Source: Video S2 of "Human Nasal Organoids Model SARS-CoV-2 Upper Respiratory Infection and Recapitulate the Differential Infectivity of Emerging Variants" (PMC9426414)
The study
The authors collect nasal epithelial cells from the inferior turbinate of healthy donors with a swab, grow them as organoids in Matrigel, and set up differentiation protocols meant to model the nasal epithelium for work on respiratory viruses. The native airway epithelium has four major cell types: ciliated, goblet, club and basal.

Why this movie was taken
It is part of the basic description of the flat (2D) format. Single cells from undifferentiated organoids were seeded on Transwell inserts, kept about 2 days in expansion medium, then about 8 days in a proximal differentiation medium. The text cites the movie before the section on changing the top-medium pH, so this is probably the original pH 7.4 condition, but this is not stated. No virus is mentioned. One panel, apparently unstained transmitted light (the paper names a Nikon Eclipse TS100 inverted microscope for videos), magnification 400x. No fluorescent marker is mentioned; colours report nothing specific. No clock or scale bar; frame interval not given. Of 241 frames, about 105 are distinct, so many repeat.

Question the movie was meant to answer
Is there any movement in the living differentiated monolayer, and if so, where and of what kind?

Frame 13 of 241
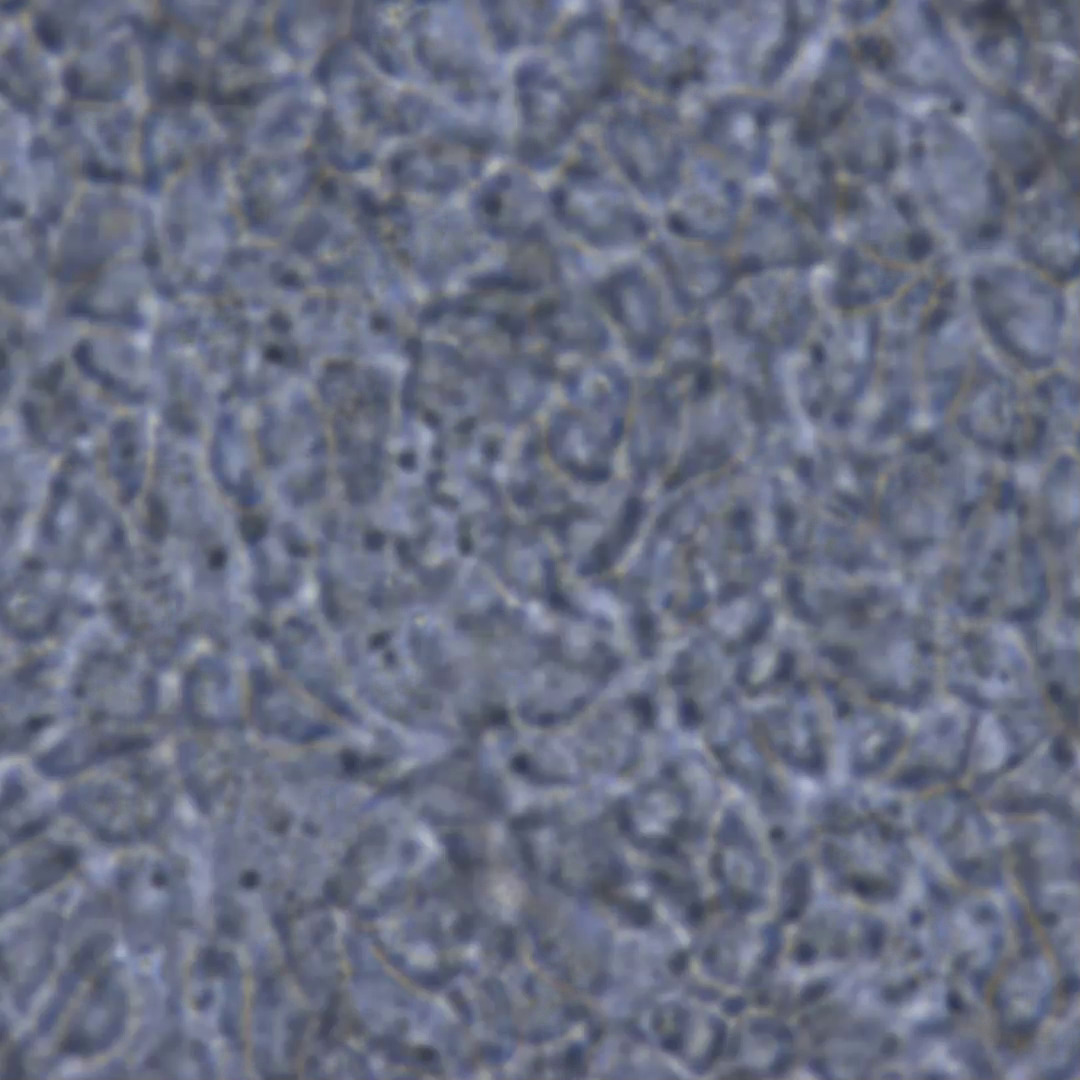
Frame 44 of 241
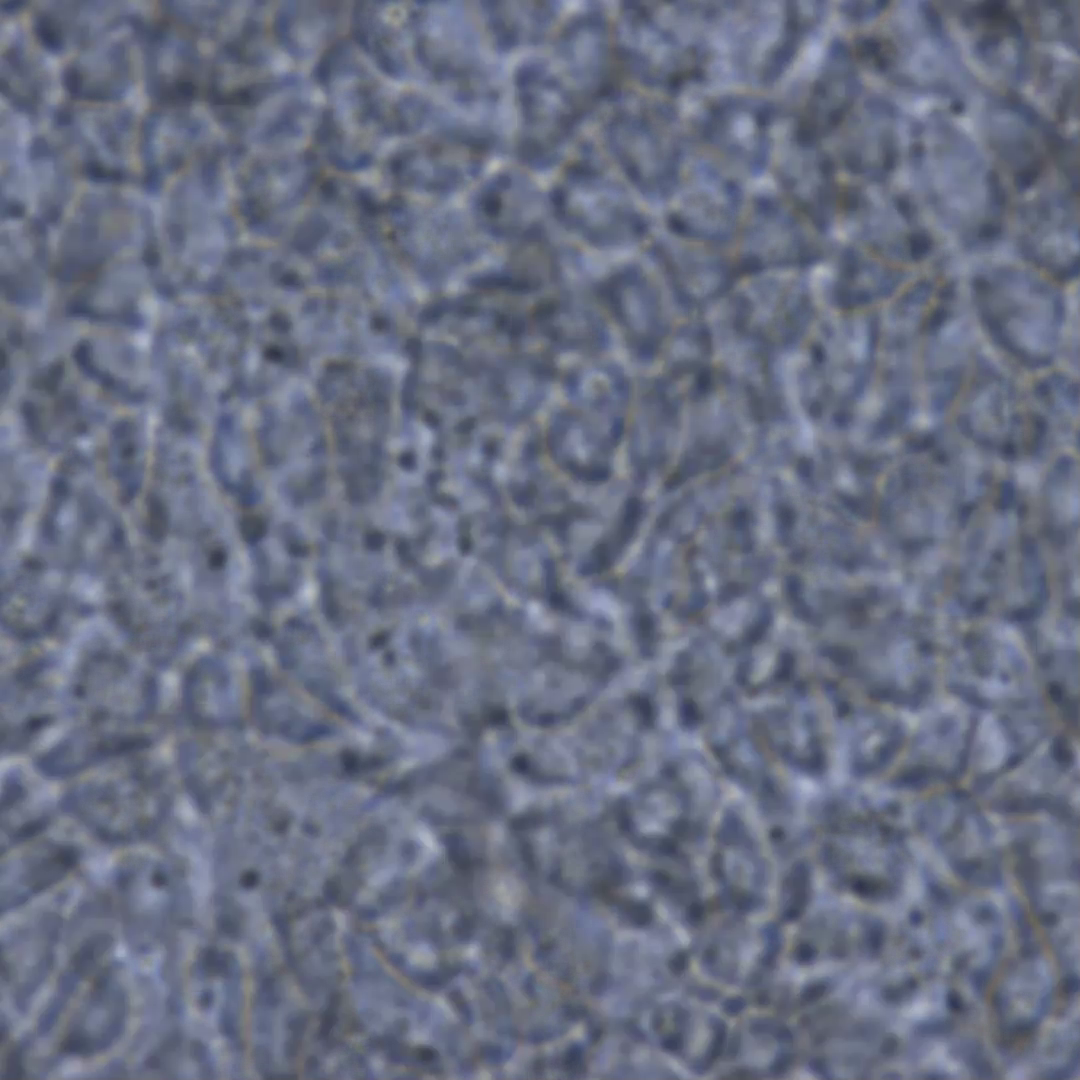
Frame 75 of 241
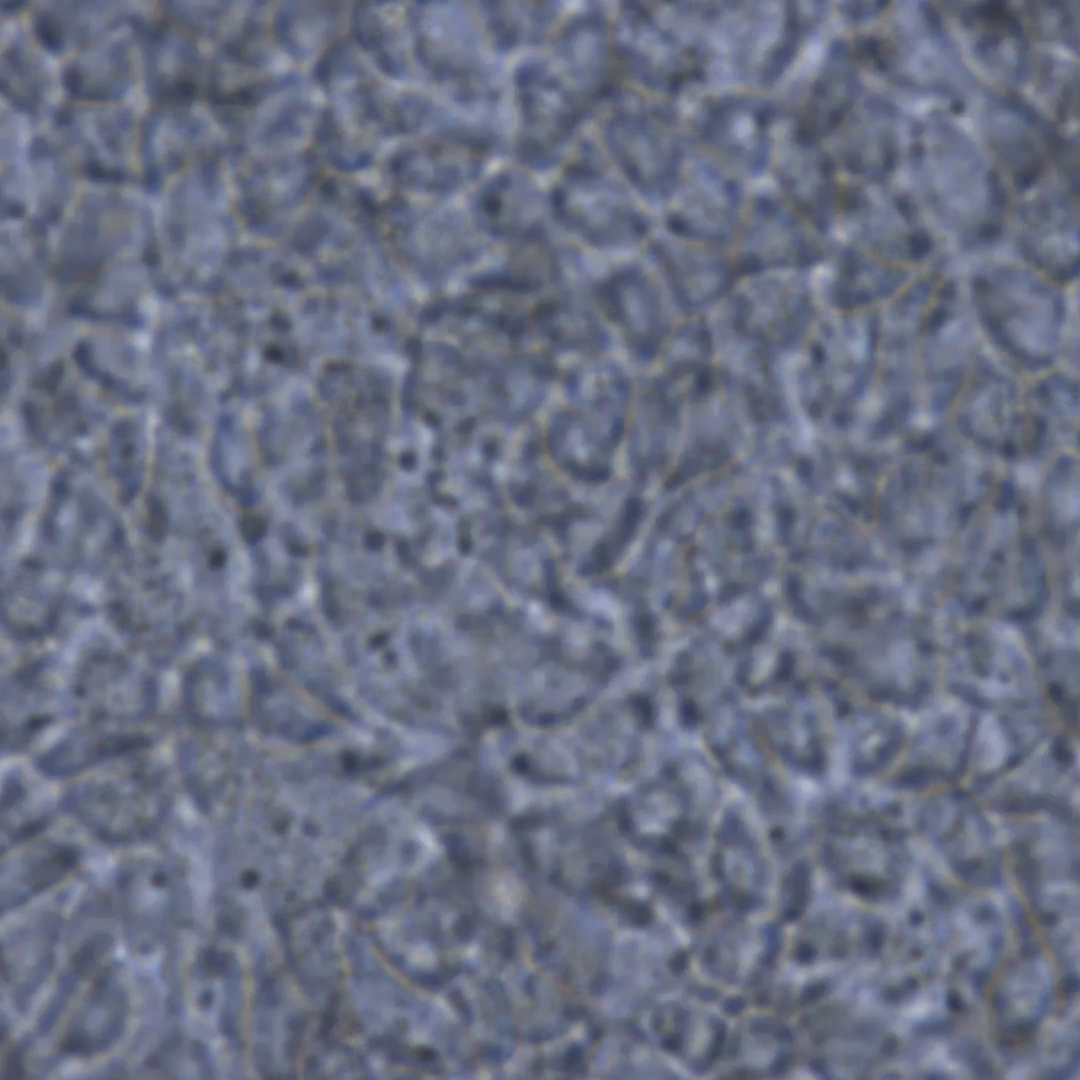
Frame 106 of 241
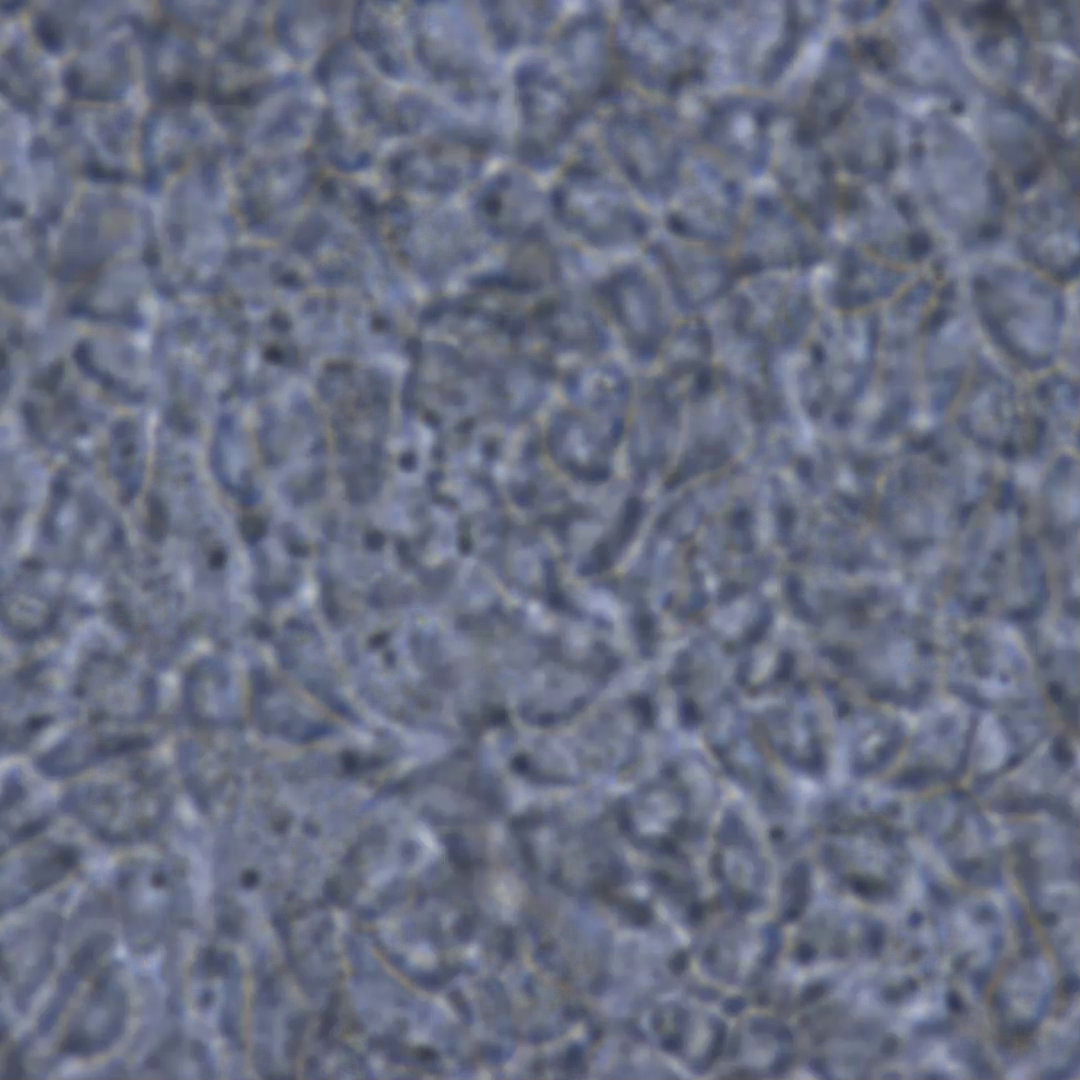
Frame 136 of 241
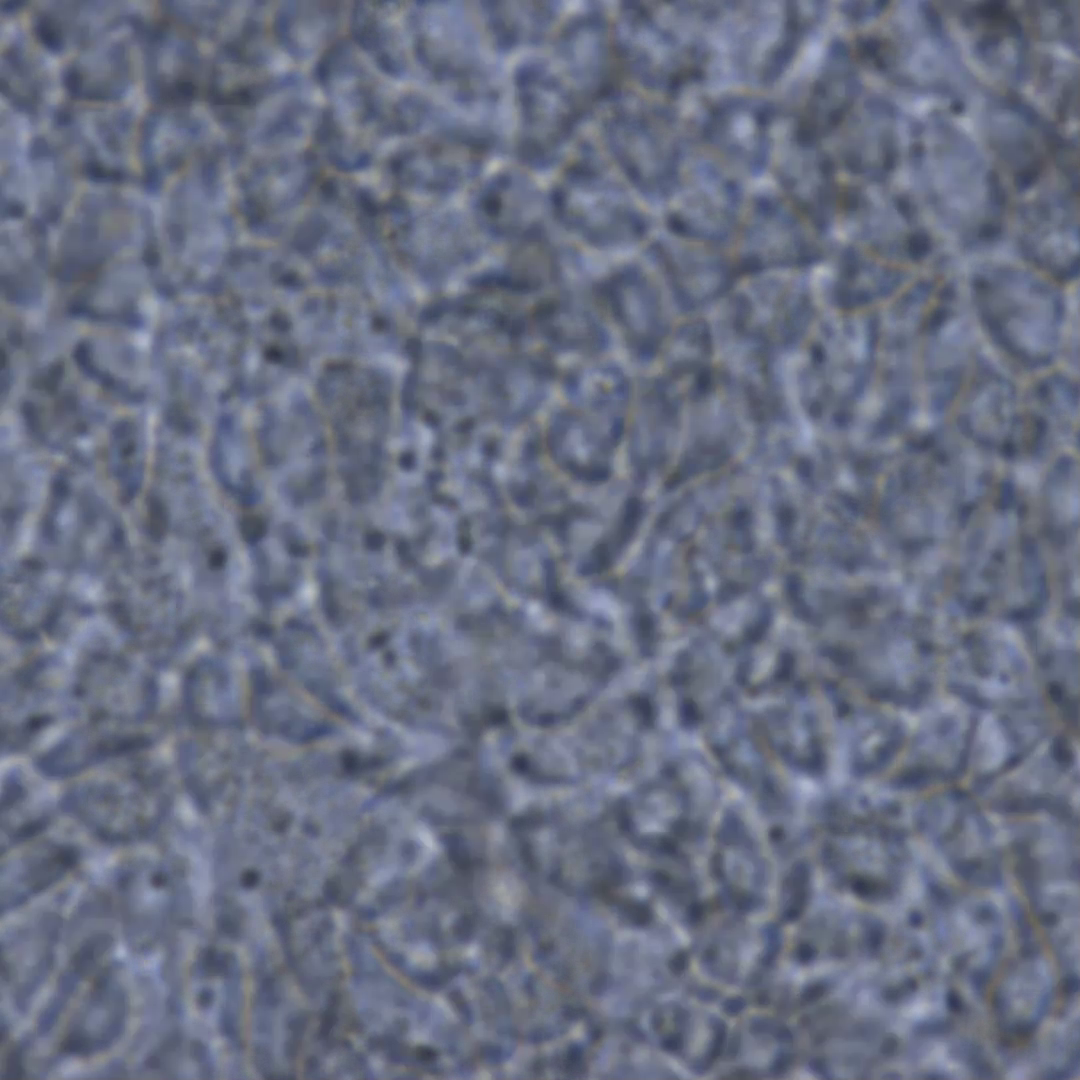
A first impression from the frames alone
Neighbouring ciliated cells keep different, stable rhythms. Two touching patches repeat at apparent rates that differ by about 15 per cent, and many patches keep the same apparent rhythm in both halves of the movie. Dynein-driven cilia couple through the fluid above them, so neighbours on a well-coupled surface tend to come into step. Persistent detuning suggests that each cell sets its own rate, perhaps through its cAMP, calcium or ATP level, its cilia length or its maturity, and that this spread exceeds the fluid coupling. Each beat is caught in only two or three images, so the rates could be aliased and the true difference could be larger or smaller.

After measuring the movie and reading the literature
Some neighbouring ciliated patches beat at different rates
In one short movie of a living sheet of lab-grown human nose cells, four of eight pairs of touching beating patches kept different rhythms throughout, although the camera was too slow to show how fast any patch really beat or why the rhythms differ.

Only four of eight touching pairs are securely out of step, and a control weakens even this: when I cut single patches in two, four of 25 cuts passed the same test. The tests that would settle the coupling claim, high-speed imaging and a change of viscosity, cannot be run here.

What is seen is nevertheless real. The sheet contains scattered beating patches, probably ciliated cells, in a largely still field. From about 102 evenly spaced images, 25 of 30 patches have a clear apparent rate, well above images shuffled in time. Each rate is stable: centroids from separated halves correlate at r=0.94, and patches differ from each other about four times more than one patch differs from itself. Rates are similar over roughly one patch and unrelated beyond about 150 pixels.

In four touching pairs the difference in spectrum repeats across halves more closely than 99% of simulated equal pairs. The lower-right chain has peaks 12 and 14% apart, close to the first reader's figure, although by centroid the second is only about 5%. Two pairs are suggestive and two fail. Distant pairs pass about as often (48%), so touching brings no obvious agreement. Tests on peak position are marginal, and my coherence test proved uninformative and is withdrawn.

Sparse sampling can alter the size and sign of a difference, but equal rates seen in the same images must look equal. Harmonics could explain pairs involving patch 15. Peaks crowd the Nyquist limit, and airway cilia are reported at 8-25 Hz at 37 C, so no true rate can be given.

My best reading is that patches keep their own rates and some neighbours are not frequency-locked. That intrinsic spread beats fluid coupling is untested: patches were not tied to cell outlines, non-ciliated cells may lie between them, and coupling was not measured. The proposed causes (cAMP, calcium, ATP, length, maturity) are also untested. The 3D movie gives no support: agreement between halves there is at chance, though its overlapping walls make it a poor test.

The source paper says only that beating cilia were discernible; Figures 1-5 and S2 plot no beat rates. The pattern is known. In zebrafish nose, stable frequency patches correspond to cells and confine synchrony to local domains, and human airway cultures show broad frequency maps. Volvox cells lock through fluid despite up to 10% difference, which makes the question sensible. What remains new is one human nasal organoid example, of low interest.

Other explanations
1. Sparse sampling invents the difference (0.05). Against: equal rates must look equal. It can change size and sign: assuming 30 fps playback (12.6 images/s), pair 2-3 could be 4.9/5.5 Hz or 7.8/7.1 Hz. Nyquist pile-up and reported 8-25 Hz at 37 C make folding likely.
2. Harmonic mixing (0.15 for pairs with patch 15). 2 x 0.295 folds to 0.41, near patches 5 and 4, so 1 of the 4 secure pairs (5-15) is vulnerable; 2-3, 3-7 and 11-14 do not fit doubling.
3. Gradual or within-cell variation in rate, so patch borders are not special (0.3). For: 4 of 25 cut patches pass. Against: within-patch centroid differences are smaller (median 0.017 versus about 0.037), and a patch may hold more than one cell.
4. Broad noisy oscillators sharing one spectrum (0.1). For: peak tests marginal. Against: centroid r=0.94 and 4 of 8 difference spectra above the 99% null.
5. Touching patches separated by non-ciliated membrane or height (0.25; compatible with different rates, undermines the coupling inference). For: ciliated cells with non-ciliated cells and gaps in Figs 1F, 3B, 4E.
6. Compression, drift or illumination (0.02). Against: shuffled null and patch-specific peaks.

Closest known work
NEAREST: PMC9940908 (opened, selected passages): zebrafish nose; frequency heterogeneous, in patches stable over time; an individual cell matches its patch better than the rest of the carpet; heterogeneity limits synchrony to local domains. Same pattern, better imaging. Left as new here: only that a similar arrangement appears in a human nasal organoid monolayer, n=1 movie.
PMC6467870 (opened, selected passages): human airway cultures, tiled frequency map and broad distribution within a field; passages read do not address touching cells.
PMC10394421 (opened, selected passages): automated frequency maps of airway cultures; method, not neighbour locking.
PMC4113993 (opened, selected passages): fluid alone locks two close Volvox cells despite up to 10% intrinsic difference; different organism.
PMC7312665 (opened, selected passages): nasal/airway cilia 8-25 Hz at 37 C, high recording rate (500 Hz) essential; supports the aliasing concern.
PMC11870595 (not opened, abstract opening only): ciliated domains with locally coordinated motion in brain ventricles.

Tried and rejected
Cross-coherence as evidence of no locking: 0 of 8 touching pairs exceeded the shifted control, but the control is miscalibrated (27% of 292 distant pairs exceed it) and the positive control is weak (10 of 25), so it is withdrawn. Peak-difference surrogates: marginal, not used as main evidence; whole-spectrum distance lost significance with fewer assumed components. Spectral identification: 9 of 25 patches ranked first, chance 1, so rates overlap. Weak high-pass map: dominated by slow compression change, replaced. Original AVI not available to settle playback rate. S1 lumen stability: none.

